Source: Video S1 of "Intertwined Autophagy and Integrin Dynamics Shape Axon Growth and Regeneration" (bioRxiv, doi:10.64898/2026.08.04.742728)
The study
The authors culture pieces of dorsal root ganglia from three-month-old mice for three days on laminin, and film vesicles live in the distal axons and growth cones, in intact axons and after cutting them, to ask how autophagy and integrin traffic relate to axon growth and regeneration.

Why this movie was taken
It is part of the basic description of growth cones, before the injury experiments. The neurons come from transgenic mice expressing LC3B, a marker of autophagic vesicles, tagged with both RFP and EGFP. EGFP is quenched by acid, so autophagosomes show both colours (yellow) and autolysosomes, formed when autophagosomes fuse with lysosomes, show red only. Single panel, spinning disk confocal, 63× objective, 1 frame per second for 2 min; the printed clock runs from 0 to 119 s. A thin drawn line outlines a region, presumably the growth cone; the file does not explain it. The scale bar length is not stated for the movie (5 µm in the matching figure).

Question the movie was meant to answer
Where are the two kinds of autophagic vesicle in the growth cone, and how, if at all, do they move or change over two minutes?

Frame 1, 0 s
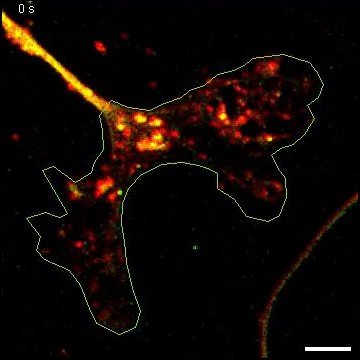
The growth cone of an adult sensory axon is spread on laminin, and its LC3B reporter lets us sort its autophagic vesicles by acidity. LC3B is attached to forming autophagosome membranes. In other neurons these often form near the axon tip, fuse with late endosomes and lysosomes, and are carried by dynein toward the cell body. Here, neutral autophagosomes should keep both tags, while acid autolysosomes should lose EGFP and keep RFP. The movie asks where each kind sits and whether it moves or converts within two minutes.

At the start, the axon widens into a cone with one lobe continuing outward, a smaller side lobe and another long lobe turned sharply away. Large vesicles or clusters carrying both tags gather just beyond the neck, probably in the organelle-rich central domain. RFP-only puncta mix with them but also spread far into the lobes, where only a few double-tagged vesicles appear. Both stages are therefore already present, and acidified compartments seem not to be confined to the axon. Very dim puncta could simply have EGFP below detection. The shaft is strongly double-labelled, but soluble LC3B and crowded vesicles in a thick process would look alike. One frame cannot reveal transport or fusion.

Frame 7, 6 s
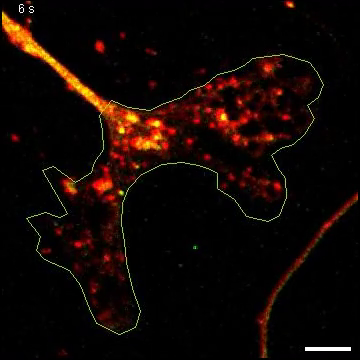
Most of the growth cone's autophagic vesicles are held near where they started, while a few make short, independent moves. In the cluster beyond the neck, one double-tagged vesicle, presumably an autophagosome, shifts toward the axon, mostly between 2 and 4 s, covers about a quarter of the scale bar (roughly 1.3 µm if the bar is 5 µm), then slips back slightly by 6 s. Its neighbours barely move, so this is not drift of the whole cone. A brief dynein-driven run along a microtubule would fit, but the motor and track are unseen, and one short, partly reversed step does not establish transport out of the cone. The other double-tagged vesicles there, and the two in the outer lobe, largely stay put, perhaps tethered or crowded.

RFP-only puncta jiggle within the lobes without a shared direction. RFP brightens in the lobes and in the thin neighbouring axon, most of all there, while EGFP in the cluster hardly changes and EGFP in the thick shaft falls. A slow focus shift toward the laminin fits this better than bleaching or synchronous acidification. No autophagosome convincingly converts.

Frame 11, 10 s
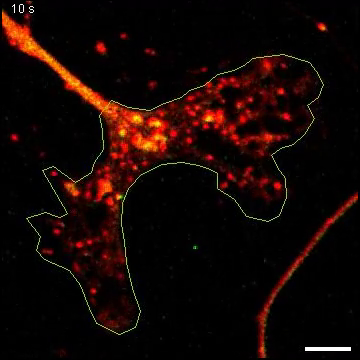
One autophagosome now makes a directed run inside the growth cone. The brightest double-tagged vesicle in the outer lobe, almost still until 7 s, moves toward the neck, mostly from 7 to 9 s. It leaves its RFP-only neighbours behind and covers about a third of the scale bar (1.6 µm if the bar is 5 µm). The earlier stillness was therefore a pause; a dynein-driven run would fit. Near the neck, a double-tagged vesicle shifts slightly outward, so retrieval into the axon is not steady.

Farther out in the same lobe, another double-tagged vesicle stays in place with its RFP unchanged while its EGFP falls to about a third of its level at 0 s. That is what acidification would look like, but EGFP weakens in the shaft too, so a focus change cannot be excluded, and the running vesicle's dimmer EGFP is no better evidence of conversion.

Outside the cone, a double-tagged vesicle travels steadily along a very faint thin process at roughly 1 µm/s, typical of microtubule motors, although that process's polarity is unknown. Most vesicles in the cone remain confined. The separated tags near the turned lobe could reflect motion between channel exposures.

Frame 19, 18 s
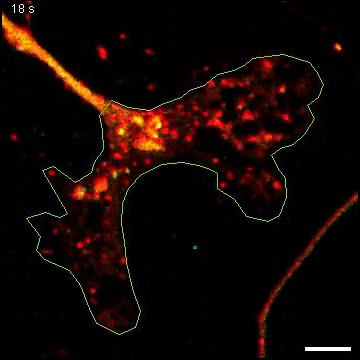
An autophagosome has travelled from the outer lobe into the cluster beyond the neck, suggesting that this central pool is fed partly from the lobes. The double-tagged vesicle lingers until about 11 s, moves inward at close to 1 µm/s (if the bar is 5 µm), and reaches the cluster by 17–18 s, passing RFP-only puncta that stay behind. This speed and persistence strengthen the case for dynein on a microtubule, though neither is seen. Its EGFP drops to about half during the run and is back when it reaches the cluster, so it has stayed neutral. Joining the cluster could mean docking or mere overlap, not fusion.

A second double-tagged vesicle creeps from the turned lobe's base toward the same region, covering about half the bar, more slowly and with hesitation, and brushing past the large RFP-rich body there. No vesicle clearly leaves the cluster for the axon. The one on the thin process outside slows.

At 18 s EGFP rebounds abruptly in the shaft and cluster while RFP falls in the lobes and the neighbouring axon. A focus change would do this, so neither the weakening nor the rebound reports acidification.

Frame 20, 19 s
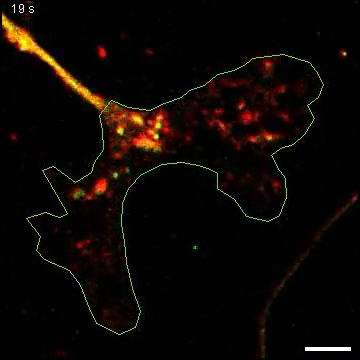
The growth cone's main autophagic vesicles hold their positions during this second, and nothing shows autolysosomes being lost. RFP falls abruptly in the lobes, in the neighbouring axon and in several puncta outside the cone, while EGFP in the double-tagged vesicles largely persists. Separate structures would not change together within a second, so a shift in focus or excitation is more likely, and it hides the faintest RFP-only puncta. The greener look of vesicles in the cluster and at the base of the turned lobe is therefore not evidence of de-acidification.

The far vesicle in the outer lobe, which had looked RFP-only since about 10 s, is double-tagged again in the same place. Its earlier loss of EGFP was thus not lasting acidification, and it warns that some RFP-only puncta may be autophagosomes whose EGFP is out of focus.

The autophagosomes in the cluster beyond the neck remain distinct, and none visibly enters the axon. The two small double-tagged vesicles between the cluster and the turned lobe also stay put, so their movement is paused. Outside the cone, the double-tagged vesicle on the thin process advances about 1 µm (if the bar is 5 µm), consistent with stop-and-go motor transport. Its tags separate slightly, as sequential channel exposures of a moving vesicle would produce.

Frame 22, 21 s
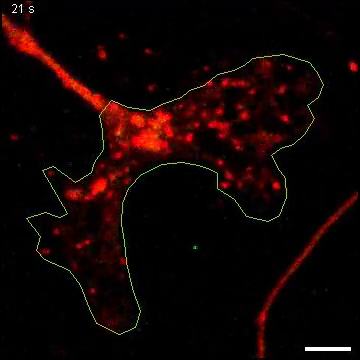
The growth cone still holds a broad population of acidified vesicles in its lobes, and its autophagosomes have probably not matured all at once. Little changes until 20 s. At 21 s, RFP rises and EGFP falls together in the central cluster, shaft, neighbouring axon and vesicles outside the cone. Fusion and acidification should occur vesicle by vesicle, so this cone-wide change is probably a focus or detection shift, and RFP-only vesicles cannot be called autolysosomes at this moment.

RFP puncta reappear throughout the lobes, confirming that the 19 s dimming was not a loss of autolysosomes. Their arrangement differs too much after one second to follow individual vesicles, and some may lie at another depth. The large vesicles beyond the neck keep their positions, still suggesting confinement.

Outside the cone, the moving vesicle continues at about 0.9 µm/s (if the bar is 5 µm), consistent with motor transport. Its loss of EGFP coincides with everyone else's, so it does not show conversion.

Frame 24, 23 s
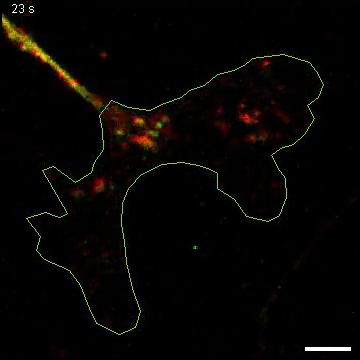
The autophagosomes beyond the neck have kept their EGFP, so the cone-wide loss at 21 s was not acidification. EGFP partly returns in several cluster vesicles at 22 s, and at 23 s they stand out as separate double-tagged vesicles in nearly the same places, still confined and not entering the axon.

At 23 s most RFP-only puncta in the lobes disappear, but RFP falls everywhere. About half remains in the thick shaft, a third in the cluster, a quarter or less in the lobes, and almost none in the thin neighbouring axon. This order follows thickness, so the focus has probably moved away from the laminin. Because the cluster dims nearly as much as the lobes, the fading does not show that the two stages lie at different depths, and autolysosome loss is not supported.

At the turned lobe's base, the small double-tagged vesicle has slipped about 1.2 µm back toward the lobe (if the bar is 5 µm), undoing about half of its approach to the pool. Opposing motors or a tether would fit.

The vesicle on the thin process outside the cone reaches the edge of the field at 22 s, ending its tracked run without conversion being shown.

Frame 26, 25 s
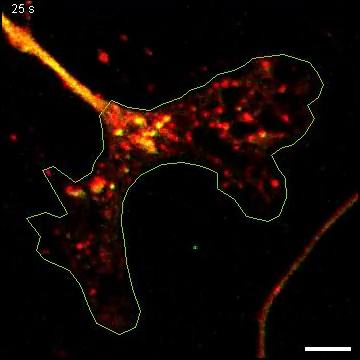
The growth cone has kept its autolysosomes: RFP-only puncta, few at 23 and 24 s, fill both lobes again at 25 s. The thin neighbouring axon reappears in the same second, so this is the focus returning toward the laminin, not a burst of new acidified vesicles. Thin lobes would hold vesicles only near that plane.

The double-tagged autophagosomes beyond the neck stay in nearly the same places through the focus change, still confined, and none enters the axon. They are bright again at 25 s alongside the RFP-only puncta, so both stages are mixed in the same plane of the central domain. Small double-tagged vesicles at the base of the turned lobe also reappear. The one that slipped back is about where it was faintly visible at 23 s, now close to the large RFP-rich body, so it has paused again.

Dark, vesicle-free patches in the outer lobe could be vacuoles or excluded regions; LC3B alone cannot tell. No conversion is visible.

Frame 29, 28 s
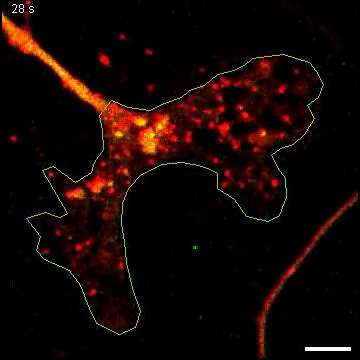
The central autophagosomes regroup locally without leaving the cone. Between 25 and 26 s, the largest double-tagged cluster beyond the neck draws into a more compact clump and separates from the double-tagged pair on its outer-lobe side, then holds that arrangement. The two vesicles nearer the axon barely move. This looks like short-range jostling, perhaps tethered vesicles pulled by motors or actin, but overlap at this resolution cannot show fusion.

Several RFP-only puncta, including those near the ends of both lobes, can now be followed from second to second and stay close to where they were, supporting confinement. By contrast, an RFP-rich spot in the neighbouring axon advances about 2.4 µm in 3 s (if the bar is 5 µm), consistent with motor transport, in a direction whose polarity is unknown.

The small autophagosomes at the turned lobe's base remain almost in place. Their EGFP dims from 27 s along with that of the shaft, so this does not show conversion.

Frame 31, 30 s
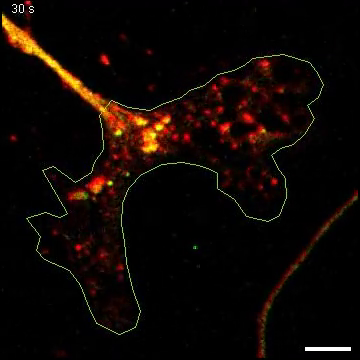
The growth cone keeps its autophagosomes parked, and their EGFP returns without any change of place, so they have stayed neutral. The small double-tagged vesicles at the base of the turned lobe, dim in EGFP since 27 s, are distinct again at 30 s within a fraction of a micrometre of where they were. That supports reading the dimming as a signal change rather than acidification. Beyond the neck, the compact clump now resolves into at least two touching double-tagged bodies, so its regrouping at 26 s probably brought vesicles together without fully fusing them. None enters the axon.

RFP-only puncta barely move at 29 s. Many fade at 30 s as the neighbouring axon also loses RFP, so this is not autolysosome loss; the brighter ones remain almost in place, still confined. The RFP-rich spot in that axon advances about another 1 µm by 29 s (if the bar is 5 µm), consistent with continued motor transport, before it is lost in the dimming.

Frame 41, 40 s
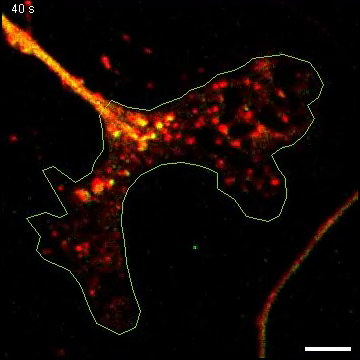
The central autophagosome clump is remodelled along the line of the axon, and a small double-tagged body breaks away toward the neck. A thin double-tagged extension reaches from the clump's base toward the neck at 32 s and is nearly gone at 33 s. From 35 to 38 s the clump stretches again, and by 40 s a double-tagged strand about one scale bar long joins the neck to a smaller, forked remnant. Motors pulling vesicles, or membrane drawn out as tubules, along microtubules entering from the axon could produce this. Vesicles lining up, or soluble LC3B in a thick bundle coming into focus, could look the same. The clump's loosening fits the earlier view that its members had not fully fused.

At 39 s a body carrying both tags lies inside the cone at the strand's inner end, and at 40 s it is at the neck, about 2 µm farther on (if the bar is 5 µm). This is the best sign yet of an autophagosome heading for the axon, at a speed that fits dynein, although the crowding makes its origin uncertain.

Neighbouring autophagosomes and the small pair at the turned lobe's base stay within about half a micrometre and keep EGFP, so the pull is local. RFP-only puncta mostly jiggle in place, and their brightening by 40 s is shared with the neighbouring axon.

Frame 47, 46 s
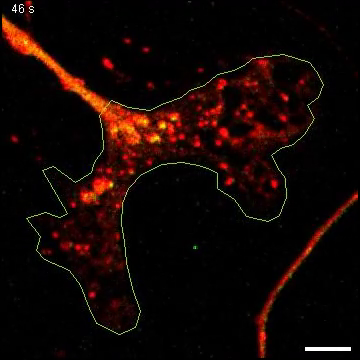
One double-tagged body leaves the growth cone while the strand behind it breaks and shortens. The body seen at the neck at 40 s is just inside the shaft at 41 s, having covered roughly 3 µm since 39 s (if the bar is 5 µm), about 1.5 µm/s. It is then lost against the bright shaft. Dynein-driven exit of an autophagosome would fit, although it was followed for only three frames, and both tags are present throughout, so it left without visible acidification.

The strand is straightest and longest at 44 s, slightly longer than the scale bar, while the bright autophagosomes that formed one arm of its fork separate and stay in place. Its free end then moves back about 1.6 µm in 2 s, leaving a broader mass against the neck at 46 s. A membrane tubule or row of vesicles pulled by motors would fit this speed, but a bundle tilting out of focus would look similar.

At the turned lobe's base, a small double-tagged vesicle stays against a large RFP-rich body for the whole interval and is still distinct at 46 s. This may be docking with a more acidified compartment, but they do not merge. EGFP falls relative to RFP in the shaft as well as the cluster, so it does not show acidification. RFP-only puncta still mostly jiggle locally.

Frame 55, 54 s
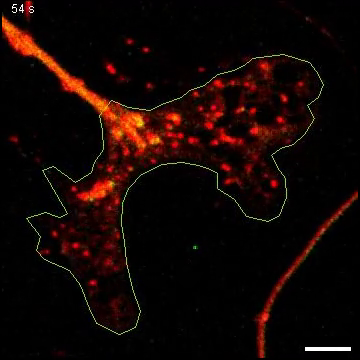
Autophagosomes are being gathered toward the neck again. One double-tagged vesicle on the outer-lobe side of the cluster creeps inward from 46 s, covers about 2.4 µm in 8 s (if the bar is 5 µm), and ends against another autophagosome near the neck. The double-tagged vesicle beside it barely moves, so this is selective transport. At about 0.3 µm/s it is slower than the earlier lobe run, as for a motor pulling through crowded cytoplasm or with frequent pauses. It keeps EGFP, and contact does not show fusion.

The retracted strand becomes thinner and straighter and lengthens slightly outward by 53–54 s. It therefore has not simply been withdrawn into the axon, and fits a bundle or tubule that shifts shape.

At the turned lobe's base, the large RFP-rich body and its neighbour join by 47 s into one elongated structure about 4 µm long, through alignment or fusion. The small double-tagged vesicle stays distinct at its tip, so docking without visible acidification remains likely.

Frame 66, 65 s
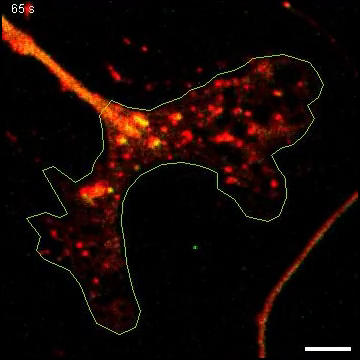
The strand beyond the neck withdraws again, leaving its neighbouring autophagosomes in the growth cone. It shortens mainly between 56 and 60 s into a compact mass, its outer end finishing about 1.5–2 µm closer to the neck (if the bar is 5 µm). Such repeated extension and withdrawal fits a tubule, or a microtubule-bound vesicle row, under fluctuating pull better than steady export, although a bundle shifting in depth could look similar. As the strand clears, a double-tagged vesicle reappears on the turned-lobe side around 59–60 s and stands clear by 65 s. It sits almost where a distinct vesicle sat until 43 s, so it was probably overlapped by the strand, not fused with it. The autophagosomes on the outer-lobe side barely move.

At the turned lobe's base, the RFP-rich body contracts modestly, from about 4.2 to 3.6 µm, so at least part of its elongation was reversible. The small vesicle at its tip shifts slightly and stays distinct with strong EGFP. Prolonged contact has not visibly acidified it, which weakens the case for imminent fusion.

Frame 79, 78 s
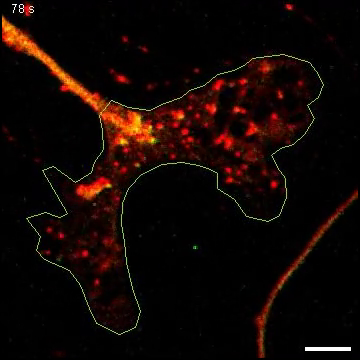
The central autophagosome mass extends into the growth cone again, so tethered membranes under fluctuating pull still fit better than steady export. It reaches outward at 70–72 s, draws back at 73–74 s, then stretches from 75 s and by 76–78 s touches the double-tagged vesicle that had stood clear on its outer side, nearly 2 µm beyond its earlier edge (if the bar is 5 µm). That vesicle hardly moves, so the mass came to it; overlap cannot show fusion.

At the turned lobe's base, the RFP-rich body fluctuates around 4 µm in length, and the small vesicle at its tip moves slightly with it, which suggests real attachment. Its EGFP weakens by about a third from 72 to 78 s, but only to the level it showed around 50–60 s, and another small vesicle nearby dims too. Local focus or noise therefore explains this as well as acidification would.

In the outer lobe, vesicle-free patches become rounder and clearer, up to about 2 µm wide, with RFP-only puncta around their edges. Swelling vacuoles could displace vesicles this way, though a depth change is possible.

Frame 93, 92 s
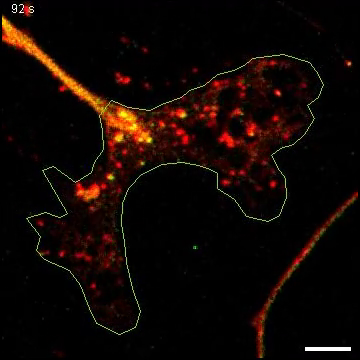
The small autophagosome at the turned lobe's base leaves the RFP-rich body still carrying EGFP. It separates from about 83 s, moves roughly 1.5 µm toward the central cluster by 85 s (if the bar is 5 µm), slips back slightly and pauses. The contact was therefore reversible docking or chance apposition. The body meanwhile shortens to about 3.3 µm.

In the central mass, what appears to be one double-tagged vesicle moves about 3 µm inward, reaches the neck by 87–88 s, then returns outward by about 1.5 µm. Such reversal suggests opposing motors or a tether and would help explain why the pool is not emptied into the axon, though crowding makes its identity uncertain. The mass's outer end stays extended.

In the outer lobe, a few puncta that looked RFP-only through the middle of the movie show EGFP again by 92 s. Probably these are autophagosomes coming back into focus, so the RFP-only class has been overcounted.

Outside the cone, a double-tagged vesicle travels about 9 µm along the same thin process as the early one and in the same direction, with a slow phase at 83–87 s, again stop-and-go transport. RFP-only puncta in the lobes mostly jiggle around persistent vesicle-free patches.

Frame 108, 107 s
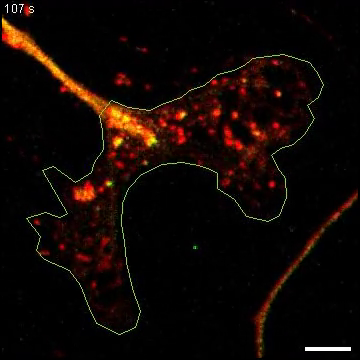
The autophagosomes still circulate locally, and one ventures across the neck only to return. A double-tagged vesicle in the central mass reaches the neck from 101 s, sits partly in the axon at 104–105 s, and is back inside by about 106 s. Opposing motors or a tether could hold it at the boundary. The small double-tagged vesicle freed from the RFP-rich body slips about 0.8 µm back toward the turned lobe by 100 s (if the bar is 5 µm), then stalls, so its earlier inward step was not the start of retrieval to the axon. It does not rejoin the body, which rounds up and shifts slightly away, and it keeps EGFP.

The central mass stays extended, narrowing by about 100 s into a nearly straight strand about 6 µm long, which ends at the double-tagged vesicle on its outer end. That vesicle barely moves, so the membranes have probably aligned along a microtubule bundle rather than been hauled anywhere. Fusion is unresolved.

Outside the cone, the double-tagged vesicle reaches the edge of the field at 93–94 s, and from 95 to 102 s an RFP-only one runs the opposite way on that process at nearly 1 µm/s. It is probably another vesicle, since traffic can pass both ways, but one vesicle that turned and acidified at the edge cannot be excluded.

In the outer lobe, RFP-only puncta line a persistent vesicle-free patch, as around a vacuole. No vesicle inside the cone visibly converts.

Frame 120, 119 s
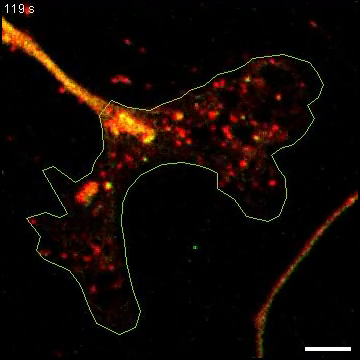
The growth cone ends the two minutes with its autophagosomes still pooled beyond the neck, and one more is drawn into that pool. The double-tagged vesicle on the turned-lobe side of the central mass creeps toward it, then closes most of the remaining gap from 117 to 119 s, about 1 µm in all (if the bar is 5 µm). The two now overlap; fusion is unresolved. Its EGFP falls by about a third in those last two seconds, but it also dipped earlier whenever the vesicle moved, and the movie ends before this could prove to be acidification. The strand stays extended, its tip drawing inward by about half a micrometre, so it has not been exported into the axon.

At the turned lobe's base, the RFP-rich body elongates again and tilts toward the small double-tagged vesicle, which barely moves and keeps EGFP. In the lobes, RFP-only puncta jiggle around the same vesicle-free patch, with a few double-tagged vesicles in the outer lobe.

Across the movie, autophagosomes concentrate near the neck, vesicles without detectable EGFP fill the lobes, directed runs are rare, only one body seems to leave for the axon, and no conversion is convincingly seen. In other neurons nearly all autophagosomes in mid-axon are acidic (PMC12005423), so maturation here is probably slower than two minutes, or happens after they leave.

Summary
The growth cone holds autophagic vesicles of both stages in one compartment and moves most of them only locally. LC3B marks autophagic membranes, and acid quenches EGFP, so double-tagged vesicles are presumably neutral autophagosomes and RFP-only puncta presumably autolysosomes. Autophagosomes pool beyond the neck from 0 to 119 s, while RFP-only puncta also fill the lobes and mostly jiggle. A rare directed run carries one autophagosome from the outer lobe to the pool (7–18 s), at close to 1 µm/s if the bar is 5 µm; dynein would fit, though it is unseen. One double-tagged body seems to leave the cone, passing the neck into the shaft at about 1.5 µm/s (39–41 s). Two later approaches to the neck end in return (87–88 and 104–105 s). The pool stretches outward and shortens (35–46 s), withdraws again (56–60 s), and re-extends from about 75 s into a strand still present at the end. Abrupt, cone-wide changes in the tags (18–30 s) are shared with the shaft or a neighbouring axon and follow their thickness, so they reflect focus rather than maturation.

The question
Partly answered. Location is fairly clear: double-tagged vesicles concentrate near the neck, with a few at the turned lobe's base and in the outer lobe, while RFP-only puncta lie among them and throughout the lobes (0, 30, 65 and 119 s). RFP-only puncta are probably overcounted: one outer-lobe vesicle loses its EGFP by 10 s and regains it at 19 s, and others there show EGFP again by 92 s. Movement is mostly confined, with occasional directed runs (7–18, 39–41 and 46–54 s) and back-and-forth steps (20–23 and 83–107 s). Conversion is not convincingly seen; vesicles followed through a dimming regain EGFP, except one that dims only in the last two seconds. Focus changes, crowding and identity lost between frames prevent reliable counts and could hide a conversion or an exit. One cone cannot show what is typical.

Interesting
1. The central pool repeatedly extends and withdraws (35–60 s, then from 70 s), and of three approaches to the neck one apparently enters the axon (41 s) while two turn back. Opposing motors or a tether might hold autophagosomes at the neck. The shape change is likely real, the exit moderately certain, the mechanism a guess. Label microtubules, image in three dimensions, and acutely inhibit dynein or kinesin.

2. A small autophagosome stays beside an RFP-rich body at the turned lobe's base from about 40 s, separates from about 83 s, and keeps EGFP. This could be reversible docking without fusion. Separation is fairly certain, docking uncertain. Label LAMP1 and a late-endosome marker, perturb tethering or SNARE proteins, and compare contact times with chance.

3. Vesicle-free patches in the outer lobe, present early, become rounder by 78 s and persist, with RFP-only puncta around their edges. They could be vacuoles, perhaps from macropinocytosis, or excluded cytoplasm. Persistence is moderately certain, identity unknown. Use a membrane dye, fluid-phase dextran and correlative electron microscopy.

